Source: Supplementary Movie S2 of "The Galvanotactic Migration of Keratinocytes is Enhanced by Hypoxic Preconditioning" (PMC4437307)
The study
The authors culture primary keratinocytes from the skin of newborn BALB/c mice, apply a direct-current electric field (EF) in a chamber, track the migrating cells by time-lapse imaging, and test what a period of low oxygen beforehand does to that migration.

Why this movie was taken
It compares two pretreatments in a low field of 25 mV/mm; most other experiments use 50 mV/mm. Left panel, 'Normoxia': cells kept in normal culture conditions. Right panel, 'Hypoxia': cells kept in 2% O2 for 6 hours beforehand. Both are then filmed in the field under normal oxygen. The arrow above the panels gives the field direction, from + (anode, left) to − (cathode, right). The cells are unlabelled, in greyscale transmitted light. Coloured lines drawn on the late frames appear to be tracks of individual cells, with yellow arrowheads apparently marking direction; the movie has no legend for them. The printed clock runs from 0 to 180 min; the methods give one image every 3 min. Scale bar 50 µm.

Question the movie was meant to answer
How do keratinocytes move in a 25 mV/mm field, and does low-oxygen pretreatment change their direction or speed of movement?

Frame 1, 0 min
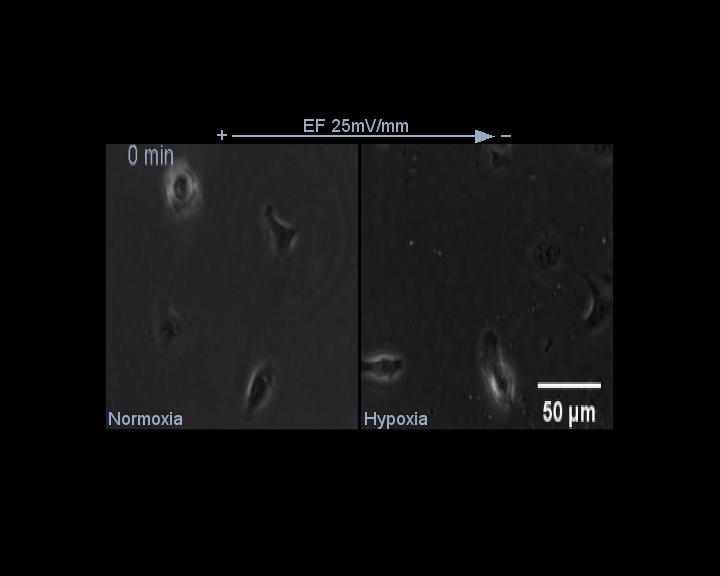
These are isolated mouse epidermal keratinocytes, the cells that crawl in to resurface a skin wound. Each normally moves by pushing out an actin-driven lamellipodium, gripping the substrate through integrins and pulling up its rear with myosin. Intact epidermis pumps ions to maintain a voltage across itself. Wounding short-circuits that voltage, creating a lateral field with its cathode in the wound, and in other studies keratinocytes migrate toward the cathode. The sensor is unsettled; candidates include redistributed membrane receptors and asymmetric EGFR or PI3K signalling. At 25 mV/mm, a 30 µm cell spans less than 1 mV, so the cue is weak. The experiment asks whether six hours at 2% O2, which could act through HIF-1α or reactive oxygen species, leaves cells better or worse at reading it, or changes their speed.

At the start, neither population shows a shared polarity toward the cathode. Among the normoxic cells, one is rounded and phase-bright, so probably loosely spread, one is thin and flat, and two are elongated or angular. The pretreated cells are equally mixed: one lies along the field axis, another stretches mostly across it, one is flat with a granular centre, and one near the cathodal edge is curved. With few neighbours touching, any later bias should mainly reflect individual cells' responses. One still frame cannot reveal who is moving.

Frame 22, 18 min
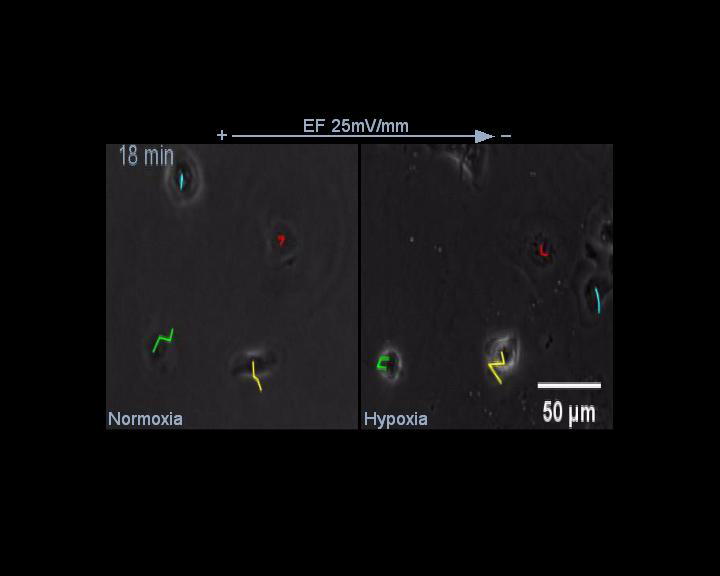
Both populations are crawling and reshaping, but neither yet shows a shared drift toward the cathode. In normoxia, one flat cell has moved about 15 µm toward the anode and 12 µm across the field, another has travelled about 15 µm mostly across it, and the angular cell spread into a thin disc by 6 min with almost no displacement. Cross-field distances here allow for a picture stretched about 1.45-fold in that direction, which also exaggerates cross-field elongation.

The pretreated cells are just as undecided. The long cell that lay across the field shortened within 3 min, put out a brief anodal protrusion, then rounded, re-elongated and turned back toward the cathode, leaving a zigzag path. Its anodal neighbour kept a process reaching out of view toward the anode until 12 min, then pulled it in by 15 min, probably by myosin contraction and adhesion release; its body hardly advanced. Such repeated protrusion and collapse suggests competing actin fronts with no stable rear. The weak field may need longer to bias them, but with so few cells, 18 min cannot separate a slow response from none.

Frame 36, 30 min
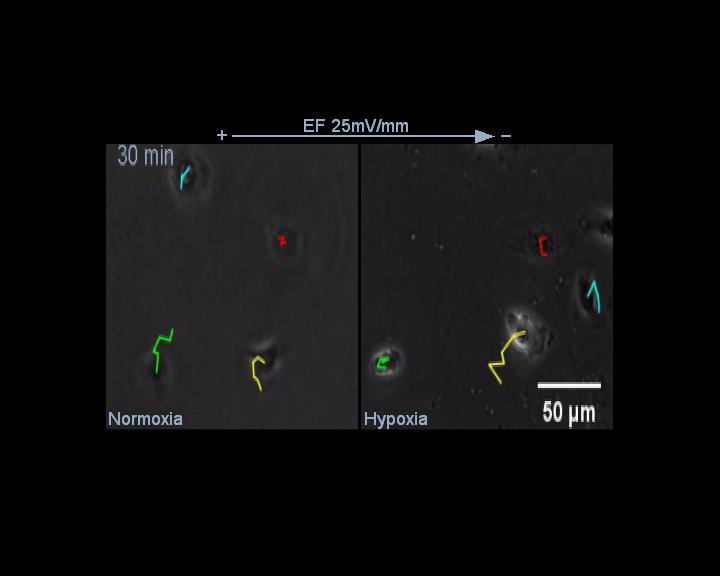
One pretreated keratinocyte has, for the moment, settled its competition between fronts. The zigzagging cell holds a broad lamella on its cathode-facing side from 24 min, with its thicker, phase-bright part behind, and carries its body about 17 µm toward the cathode and 12 µm across the field, at nearly 2 µm/min. Nearly all its cathodal progress comes in this interval. Probably actin assembly at that edge now dominates while myosin retracts the rear; a delayed field response would fit, but so would a chance turn that persisted.

Its fellow pretreated cells do not follow. The anodal one stays compact and nearly in place, the granular one spreads a thin sheet toward the anode while its body shifts slightly across the field, and the cathodal-edge cell separates from its neighbour and doubles back, mostly across the field and slightly anodally. In normoxia, two cells make short cathodal turns of under 10 µm, one moves across the field, and the flat disc stays put. A pretreatment effect is not yet established.

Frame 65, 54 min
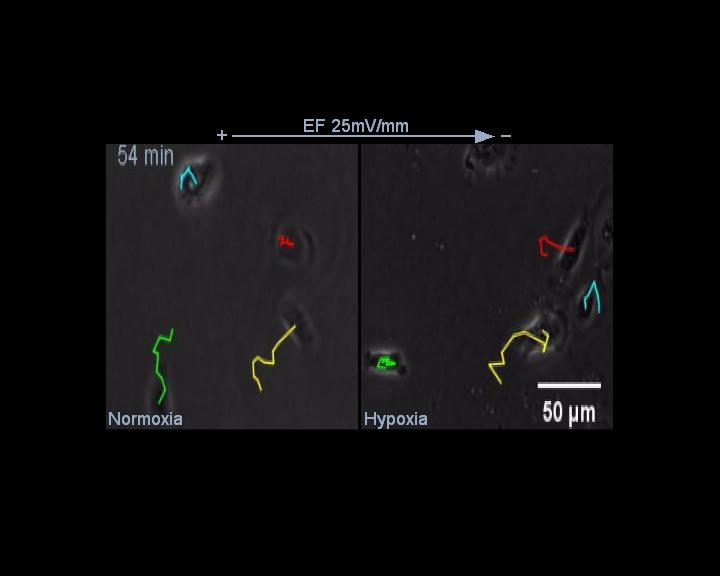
Both populations now contain a cell with a real cathodal run, so the pretreated group no longer stands apart. The granular pretreated cell reverses: its anodal sheet is still out at 36 min, but by 42 min the body has shifted cathodally. By 45 min it has a taut, bright anodal margin, probably a rear being pulled in by myosin. It ends about 20 µm nearer the cathode, stretched across its path like a crawling keratinocyte with a broad front.

In normoxia, one cell extends obliquely cathodeward until 45 min, then shortens from behind by 48 min. It gains roughly 24 µm cathodally and 21 µm across the field. Another travels about 17 µm almost purely across it, so these cells can move; what they lack is a common heading.

The zigzagging pretreated cell does not keep its front: it rounds by 33 min, gains about 15 µm cathodally by 36 min, then stalls and respreads. Its anodal neighbour still barely moves. A weak field may bias such turns, but so few cells cannot show it.

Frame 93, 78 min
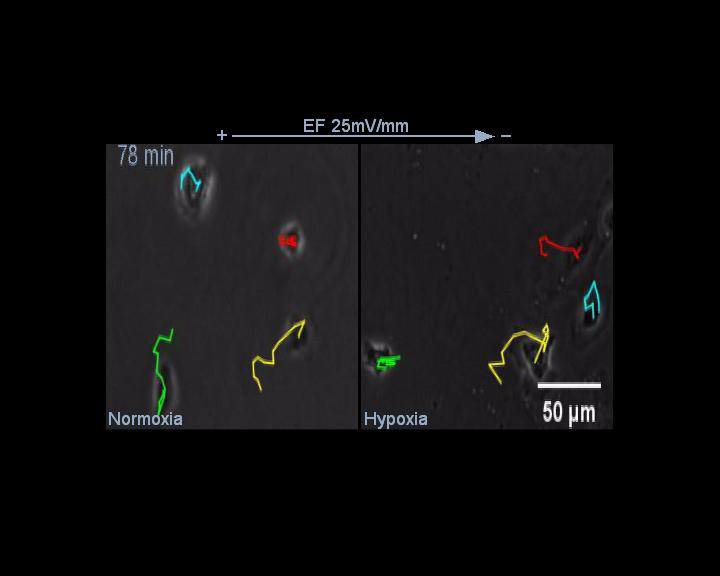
Neither population sustains its cathodal run, so polarity is still easily overturned. The pretreated zigzagging cell holds a broad cathode-side sheet at 57-60 min, facing the thin sheet of the pretreated cell at the cathodal edge across a narrow gap. By 69-72 min that side is a narrow, bright margin and a thin sheet spreads anodally and across the field; by 78 min the body has followed, roughly 20 µm across and slightly anodal. The old front has probably become a myosin-contracted side as actin assembly shifted elsewhere; a touch from the neighbour could have prompted the turn. The most anodal pretreated cell widens cathodally by 66-69 min but ends rounded, with no net gain. The granular cell gains only about 5 µm and thins into a long diagonal shape, so its earlier broad-fronted run did not persist.

Normoxic cells reverse too: the cathodal runner gains under 10 µm, then turns back, and the cross-field cell doubles back after 66 min. The flat disc contracts without travelling. Motility without stable steering fits a weak cue in both groups; a pretreatment difference remains unproven.

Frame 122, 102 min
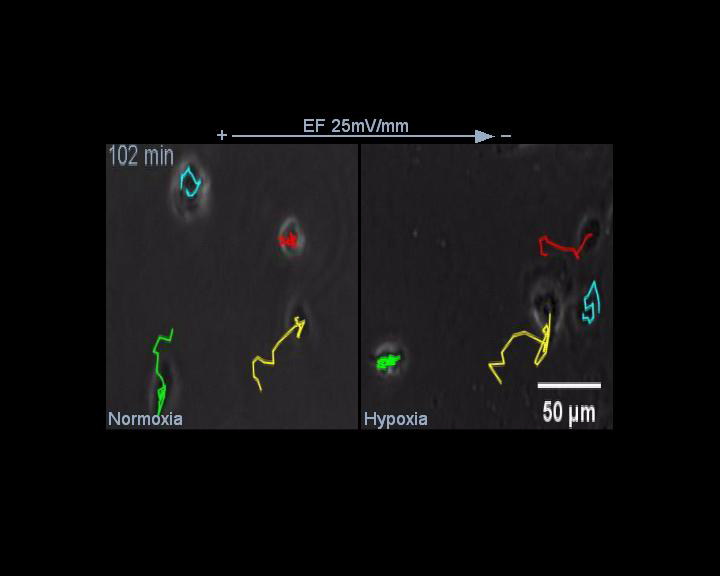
The pretreated zigzagging keratinocyte reverses its polarity again and makes a long run, though mostly across the field. Until 87 min it keeps its body at the end of its previous excursion, stretched into a tail. By 93 min the tail has shortened and the body has turned back. At 96 min a broad, thin lamella fans out ahead, with bright, tapered material behind. By 102 min the body has gone about 27 µm back across the field but only about 10 µm cathodally, near 2 µm/min once it is moving, no faster than its burst at 30-36 min. Probably actin assembly resumed on the opposite side while myosin retracted the former front. Its machinery is strong, but the field barely sets its heading.

The granular pretreated cell draws its diagonal body into a compact oval, gaining roughly 8 µm cathodally and as much across the field. The other pretreated cells stay local. Normoxic cells make only short turns and backtracks. The pretreated group looks livelier here, but only through two cells, and neither shows sustained cathodal steering.

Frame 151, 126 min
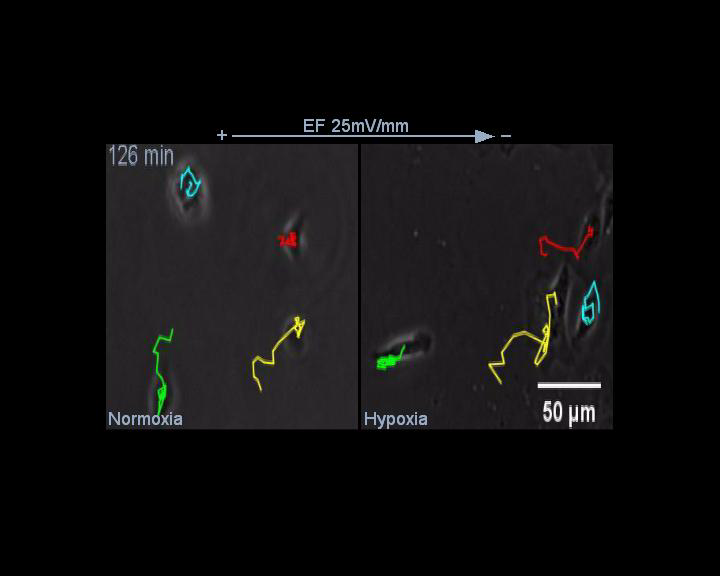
The most anodal pretreated keratinocyte finally breaks symmetry, toward the cathode. After staying compact until 108 min, it stretches along the field axis from 114 min and by 126 min spans about 45 µm, with a dark, thick body toward the cathodal end and a thin tail still anchored anodally. Its tracked position advances about 12 µm cathodally and 8 µm across the field, mostly after 117 min. Probably actin protrusion has won on the cathodal side before the rear adhesions let go. This could be a delayed field response, or a spontaneous polarization that happens to align.

The zigzagging cell loses its cross-field run: it gains about 10 µm more by 108 min as its fan narrows, and by 114 min it is stretched across the field and nearly stalled, lying close alongside the pretreated cell at the cathodal edge. By 126 min its former leading end tapers and its tracked position is backing up, so another reversal may be starting. That neighbour blocks its cathodal side, so crowding could override the field here. The normoxic disc pulls into an angular spindle without travelling, and the other normoxic cells make only small shifts. Pretreated cells remain more active, but their headings still disagree.

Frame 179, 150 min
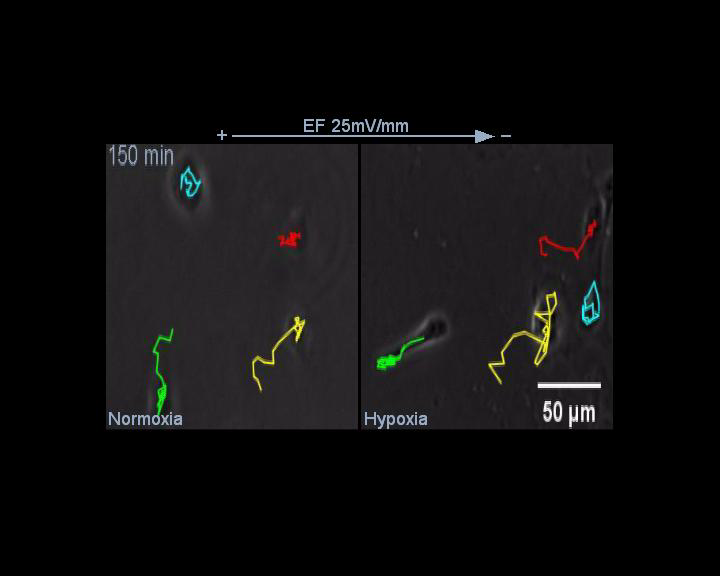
The most anodal pretreated keratinocyte keeps its cathodal polarity and begins to carry its body along. Little moves until 141 min while the cell stretches obliquely cathodeward. Its tracked position then gains about 15 µm cathodally and 4 µm across the field, mostly after 144 min. A thick leading end now trails a long, narrow tail, so actin protrusion is probably outpacing release of the rear adhesions. Persistence strengthens the case for a delayed field response, but only in this one cell.

The zigzagging pretreated cell completes the reversal suspected at 126 min: its tapered former front is gone by 138 min, a thin sheet spreads anodally, away from the neighbour it had been lying against, and the body follows by about 15 µm. Retreat from contact would explain this as well as any change in its reading of the field. By 150 min that side is a bright, drawn-in margin and the body has stepped back cathodally, so the new front failed too.

The normoxic spindle flattens again without travelling, and its companions stay almost in place. The pretreated advantage is still clearer in activity than in shared direction.

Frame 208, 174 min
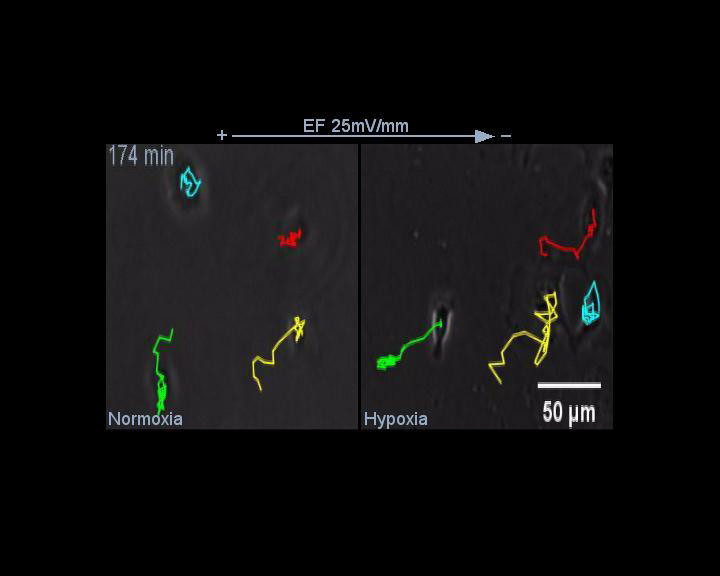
The most anodal pretreated keratinocyte releases its anchored rear, completing its cathodal step, but then loses its front-rear shape. Its body advances while the tail holds until 156 min; by 162 min the tail has been pulled in, probably as myosin tension broke the last adhesions. Its tracked position gains about 13 µm cathodally and 8 µm across the field, nearly all by 162 min. The cell then stretches across the field between two taut, bright sides and stalls, perhaps with protrusions competing at both ends. That weakens my 150 min case for stable field guidance.

The zigzagging cell takes another short cathodal step, then from 156 min spreads a very thin lamella anodally and across the field, leaving a long tail on its cathodal side; by 174 min its body has shifted roughly 10 µm each way. The granular cell moves about 7 µm across the field. One normoxic cell backtracks across it while the others stay local. Neither group holds a shared heading, although three pretreated cells now lie about 35-45 µm cathodal of their starts.

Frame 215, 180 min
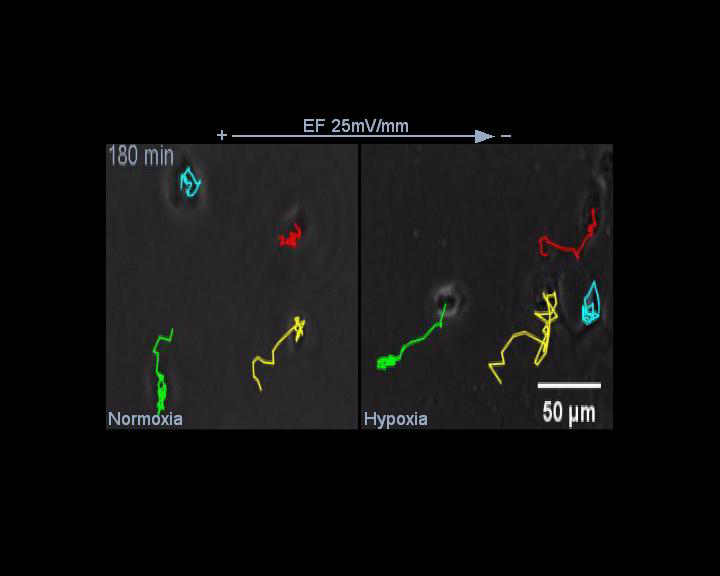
The most anodal pretreated keratinocyte resolves its cross-field stretch by letting go at one end. By 177 min it has snapped into a compact disc with a bright rim, and by 180 min its track shows about 10 µm across the field and 5 µm cathodally. Myosin tension probably broke the weaker adhesions, making this a recoil rather than steered crawling. One normoxic cell elongates and shifts a few micrometres; the others barely change.

Net displacement shows a bias that the changing headings hide: despite their reversals, three of four pretreated cells finish roughly 35-50 µm nearer the cathode. Among normoxic cells, one gains about 30 µm, one about 13, and the others show little or slightly anodal net movement. A weak field could bias which protrusions survive without fixing polarity, with hypoxic pretreatment strengthening motility or sensing. But those three pretreated cells also drift about 25-50 µm to the same side across the field, and four cells per group cannot separate these explanations.

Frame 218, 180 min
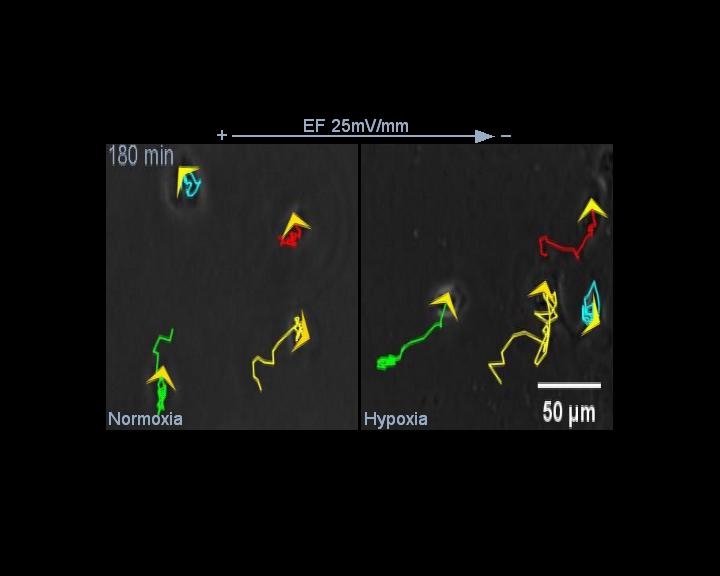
The keratinocytes have not moved: the clock still reads 180 min, the cell bodies and tracks are unchanged, and only arrowheads, apparently marking direction, have been added. No late behaviour remains to test the field response.

If the arrowheads show final heading, the cells end without pointing together at the cathode. Three pretreated cells head mainly across the field, and the fourth, whose track loops back on itself, points obliquely cathodeward. The normoxic headings are mixed. Net cathodal gain without cathode-locked fronts would suit a weak bias on which protrusions survive.

Two of the three displaced pretreated cells end about 35° off the cathodal direction, so they travelled farther along the field than across it; the zigzagging cell went farther across, about 55° off. All three, however, deviate toward the same side. A field along one axis would not predict that, so a shared non-electrical influence or chance remains possible. Pretreatment goes with greater displacement here, but better directional sensing is not shown by four cells per group in a movie without a no-field panel.

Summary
Isolated keratinocytes crawl by setting an actin-driven front against a myosin-contracted rear, and a field can steer them only by biasing which front survives. At 0 min neither group shares a polarity. By 54 min two normoxic cells have travelled, one obliquely cathodeward and one almost purely across the field; thereafter all four stay largely local. Pretreated cells remain more mobile. The zigzagging cell runs cathodally by 30 min, then repeatedly replaces its front, including a long cross-field reversal by 102 min; some of its turns follow close approaches to the pretreated cell on its cathodal side. The granular cell moves cathodally by 54 min and then drifts obliquely, increasingly across the field. The most anodal cell hardly travels until about 114 min, then polarizes cathodally, releases its tail by 162 min and recoils across the field by 177 min. The fourth loops locally. Fronts therefore form readily but seldom last. In a much stronger field of 200 mV/mm, human keratinocytes hold persistent cathodal lamellipodia [PMC5756539]. A weak field bias on front survival is my inference; actin, myosin and adhesions were not labelled.

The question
Partly. Over 180 min, three of four pretreated cells end roughly 35-50 µm nearer the cathode, while the fourth gains nothing. Among normoxic cells, one gains about 30 µm, one about 13 µm, one almost nothing, and one ends slightly anodal. The 174 and 180 min tracks show this best; 54 and 102 min show that gains come in separate bursts. Hypoxic pretreatment thus goes with greater net displacement and, in these cells, more cathodal progress. Faster crawling is less certain, because one pretreated cell was nearly stationary for most of the movie. Better directional sensing is not established: two of the three displaced cells went farther along the field than across it, but all strayed to one side, and there are only four cells per group. This movie has no no-field panel. In the study's companion movie S3, pretreated cells without a field roam with no common heading, while pretreated cells in a field, whose strength is not printed, mostly run far cathodeward.

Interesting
The two mobile normoxic cells gain nearly all their displacement by 54-66 min, then dwell, whereas two pretreated cells make large moves later. Pretreatment may sustain motility rather than sharpen sensing. Confidence: moderate for the pattern, low for the cause. Test: compare speed over time in many cells, with and without field, with HIF-1α inhibited or reactive oxygen species scavenged.

The zigzagging pretreated cell retraces nearly the same cross-field path, and by 138 min spreads away from the cell it had been lying against. It might be following matrix it deposited, since keratinocytes lay down laminin-332 in patterns on the dish [PMC3341393], or retreating from contact with its neighbour. Simple front-rear oscillation could also explain it. Confidence: low. Test: stain laminin-332 beneath tracked cells or block its integrins, and compare turns in cells with and without a close neighbour.

Three pretreated cells drift to the same side across the field, as does one normoxic cell, while another normoxic cell goes the opposite way. Chance, flow, a substrate gradient or a misaligned field could contribute. Confidence: high for the drift, low for any shared cause. Test: reverse or rotate the field, switch it off, and track beads for flow.

